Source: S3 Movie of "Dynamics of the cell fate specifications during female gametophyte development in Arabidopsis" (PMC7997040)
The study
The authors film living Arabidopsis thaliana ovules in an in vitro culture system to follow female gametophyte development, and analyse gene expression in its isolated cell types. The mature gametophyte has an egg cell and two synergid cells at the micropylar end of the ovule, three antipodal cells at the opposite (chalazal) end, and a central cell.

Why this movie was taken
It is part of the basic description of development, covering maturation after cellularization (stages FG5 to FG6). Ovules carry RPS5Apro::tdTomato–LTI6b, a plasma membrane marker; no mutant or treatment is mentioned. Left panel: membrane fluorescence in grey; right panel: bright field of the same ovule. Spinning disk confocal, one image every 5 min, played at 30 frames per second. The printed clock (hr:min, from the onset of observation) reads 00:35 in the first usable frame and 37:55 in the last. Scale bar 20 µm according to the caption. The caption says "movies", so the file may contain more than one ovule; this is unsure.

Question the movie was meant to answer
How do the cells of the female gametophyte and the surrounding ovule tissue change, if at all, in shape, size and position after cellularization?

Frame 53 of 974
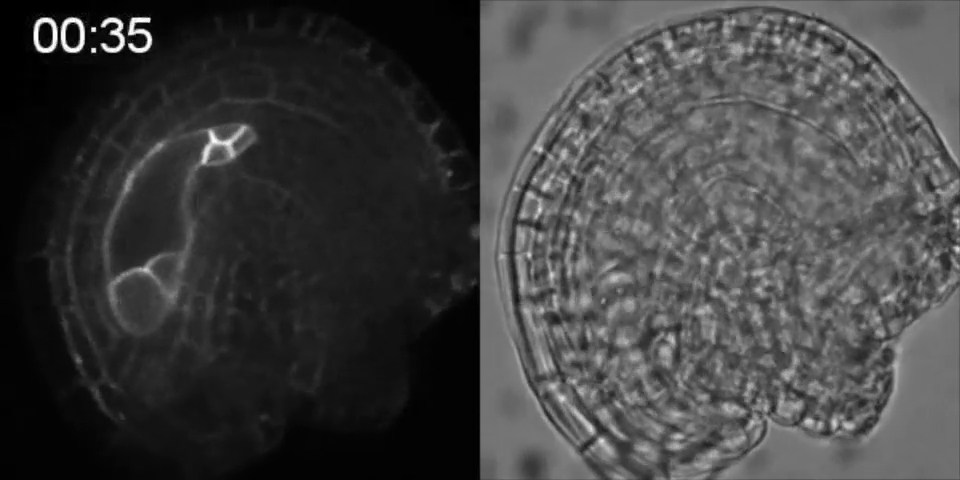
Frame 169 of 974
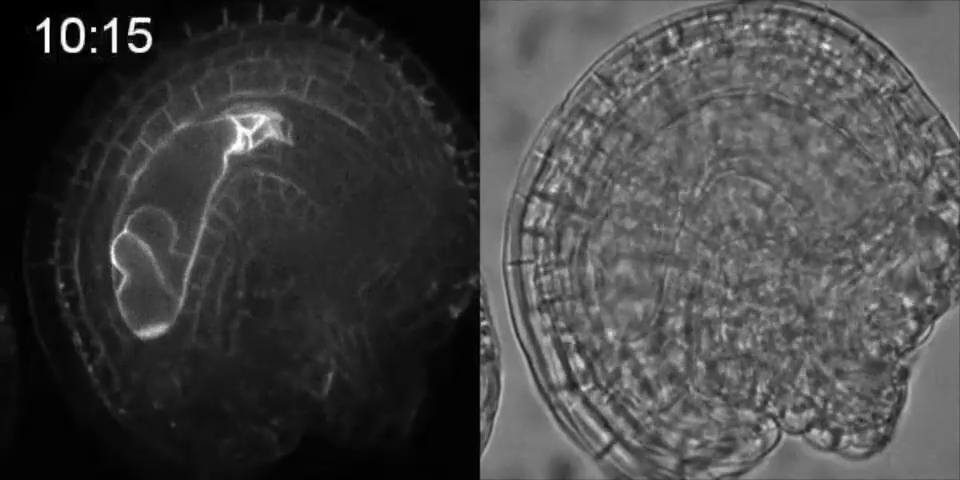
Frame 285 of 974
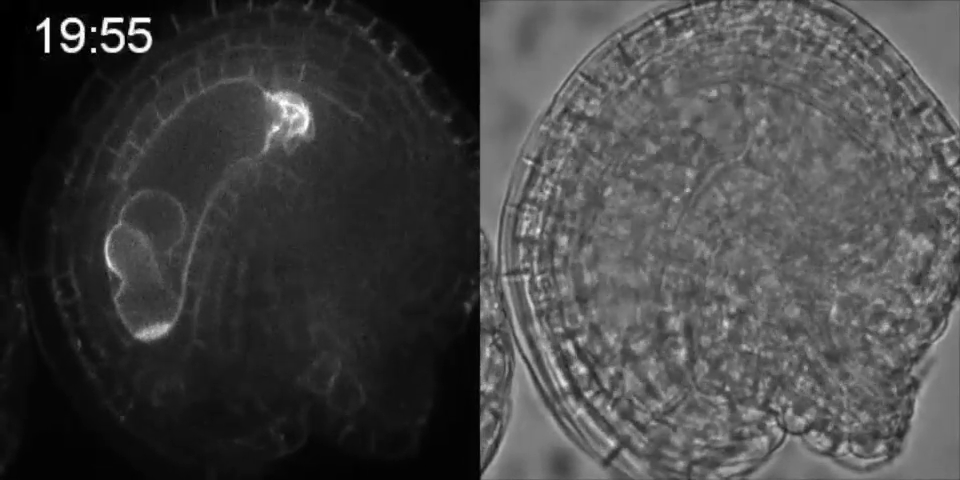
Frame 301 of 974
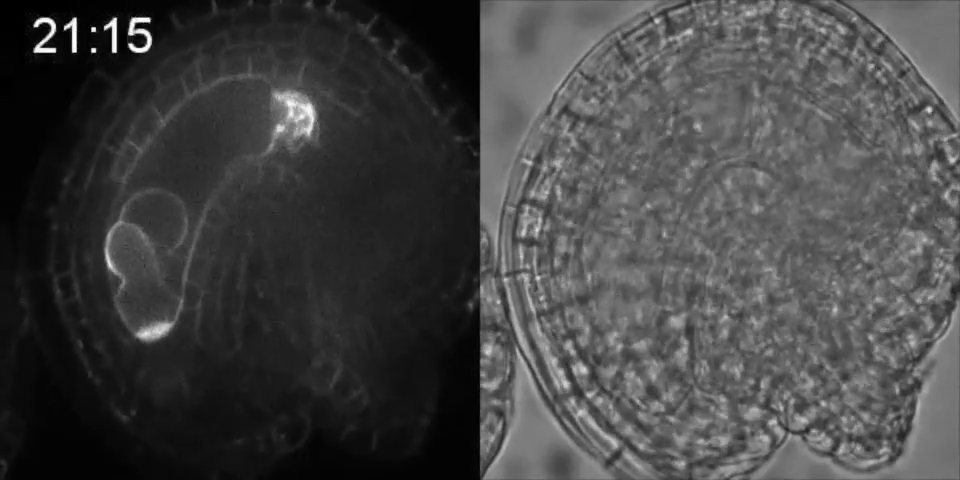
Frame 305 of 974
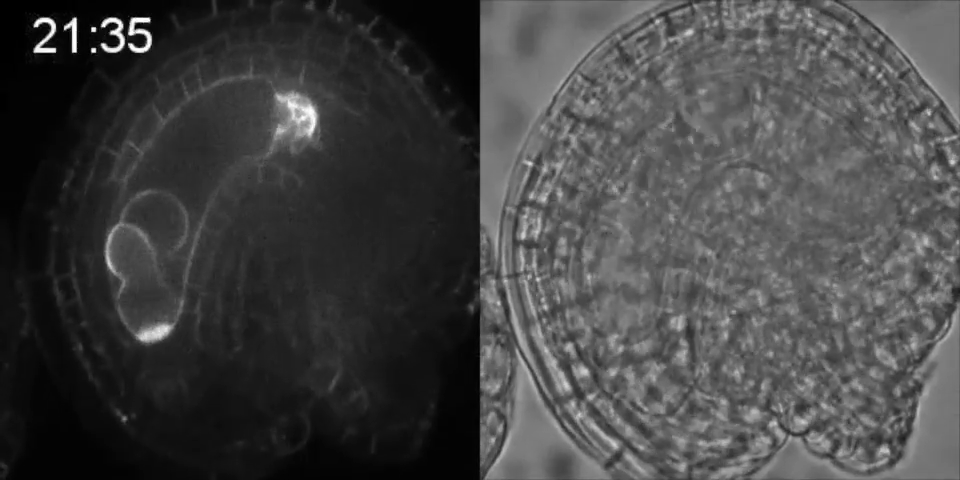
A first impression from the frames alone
The egg dome starts as a narrow local bulge rather than by the whole cap rising. Seen: at frame 79 the presumed egg has a shallow, nearly flat cap. At 105 a round bulge stands next to its junction with the neighbouring cell, while the rest of the cap remains as a flat shelf reaching the inner sac wall. The shelf persists to about 169 as the bulge widens, and is no longer distinct by about 210 to 237. The first bulge forms within about two hours, compared with many hours of slow widening afterwards. Inference: one patch of the egg-central cell boundary may soften first, before turgor inflates it. This would mean that egg polarity is set by local wall loosening.

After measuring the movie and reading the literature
Plant egg starts lengthening beside its neighbour cell
In two of three filmed Arabidopsis ovules the young egg cell began to lengthen as a local swelling beside the seam with its neighbouring synergid cell, and in all three the visible synergid swelled first beside that same seam; the cause was not tested.

The egg cell of Arabidopsis starts as a small wedge beside a synergid and becomes a pear-shaped cell bulging into the central cell. Does that dome rise as a whole or from one spot? Local start with a remaining shelf: eggs in 2 of 3 ovules. Junction-first start: synergids in 3 of 3. The mechanism was not tested in any.

In the first record the presumed egg's upper membrane is almost flat at 02:45 (frame 79). Within 20 to 40 minutes a knob rises beside the point where egg, synergid and central cell meet. The apex climbs 29 pixels in 130 minutes, then slows about threefold, while the outer cap moves about one pixel over the first three hours or so. The shelf is absorbed only many hours later. Drift is a few pixels and wrongly timed.

The first reader missed that the synergid does the same across the junction: near the seam it advances about 30 pixels while its outer part stays still. The event is a pair of bulges flanking a shared seam.

In S6 the egg, later identified by its nuclear reporter, swells beside the junction and keeps a shelf, though that movie drifts and its membranes look saturated. S2 speaks against the claim for eggs: after a slow whole-cap rise, 25 to 70% of the cap accelerates together at about frame 410 and only the edge lags. That is close to the refutation the reader named. Its synergid, however, rises in sequence from junction towards the sac wall. S4, S7 and S14 cannot test onset.

Local wall softening is one possible reading. A partition anchored at the sac wall, pushed outward by two elongating cells and cut off-centre, explains more of the data, although the sharp corner and the outward front argue for a real difference along the cap. No movie reports wall, turgor or secretion, and no z-stack at onset is available. The step to egg polarity is unsupported: the synergid bulges on the same side with its nucleus far away.

The paper reports elongation and its onset 3.7 hours after cellularization, and Figs 2A and 3C show the resulting shapes. I found no description of local initiation in the passages read, in two reviewer files searched, in PMC3778002, or in five searches. Those cover open papers only; older electron microscopy may already explain thin walls here. It is a real, modest detail of a reported process.

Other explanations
1. Partition loosened or thinner next to the junction (about 30%). For: sharp corner, outward front, bulges of both cells round one junction. Against: S2 egg cap rises broadly; no wall, turgor or exocytosis marker.
2. Nucleus or cytoplasm alone sets the egg bulge site (about 5%). For: S2 egg nucleus lies under the dome; S6 egg nucleus is in the bulge later; S4 mitochondria gather in a round head. Against: the S2 synergid bulges with its nucleus staying micropylar. Order of nucleus and bulge in the egg is unresolved.
3. Out-of-plane dome drifting into view (about 5%). For: one displayed plane or projection; Methods mention maximum-intensity projections without saying for which movies; S6 has an exposure or plane change near 150-153. Against: continuous growth beside a static shelf and sac wall; recurrence in S6 before 150.
4. Egg polarity is set by local wall loosening: untested. The synergid, whose nucleus lies at the opposite end, bulges on the same chalazal side, so the bulge is not egg-specific.

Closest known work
PMC7997040 (source, opened): same event, timing and images, with elongation reported and plotted; left as new is only the site of initiation and the lagging shelf. PMC3778002 (MYB64/MYB119, opened by keyword): FG5 cellularization and polarity, cites nuclear position for fate; no egg cap shape in the passages read. Not opened, abstract openings only: PMC5599461 (molecular movement between central cell and egg apparatus), PMC4282716 (pectins in Hyacinthus embryo sac walls), PMC10980338 (note on Susaki 2023, synergid polarity). From memory, untested here: electron microscopy describes chalazal walls of egg-apparatus cells as thin or incomplete, which would make bulging there expected.

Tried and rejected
Drift, focus and splicing as causes: registration and frame differences show small jumps, too small and wrongly timed. The automatic cap tracker fails near the junction and at the faint shelf, so kymographs and clean columns were used. The junction is saturated (255) in record 1, so its bright spot was not interpreted as a membrane store. S4, S7 and S14 rejected as tests of onset. Order of nucleus and bulge could not be resolved. S6 motion after frame 150 was not used for onset.

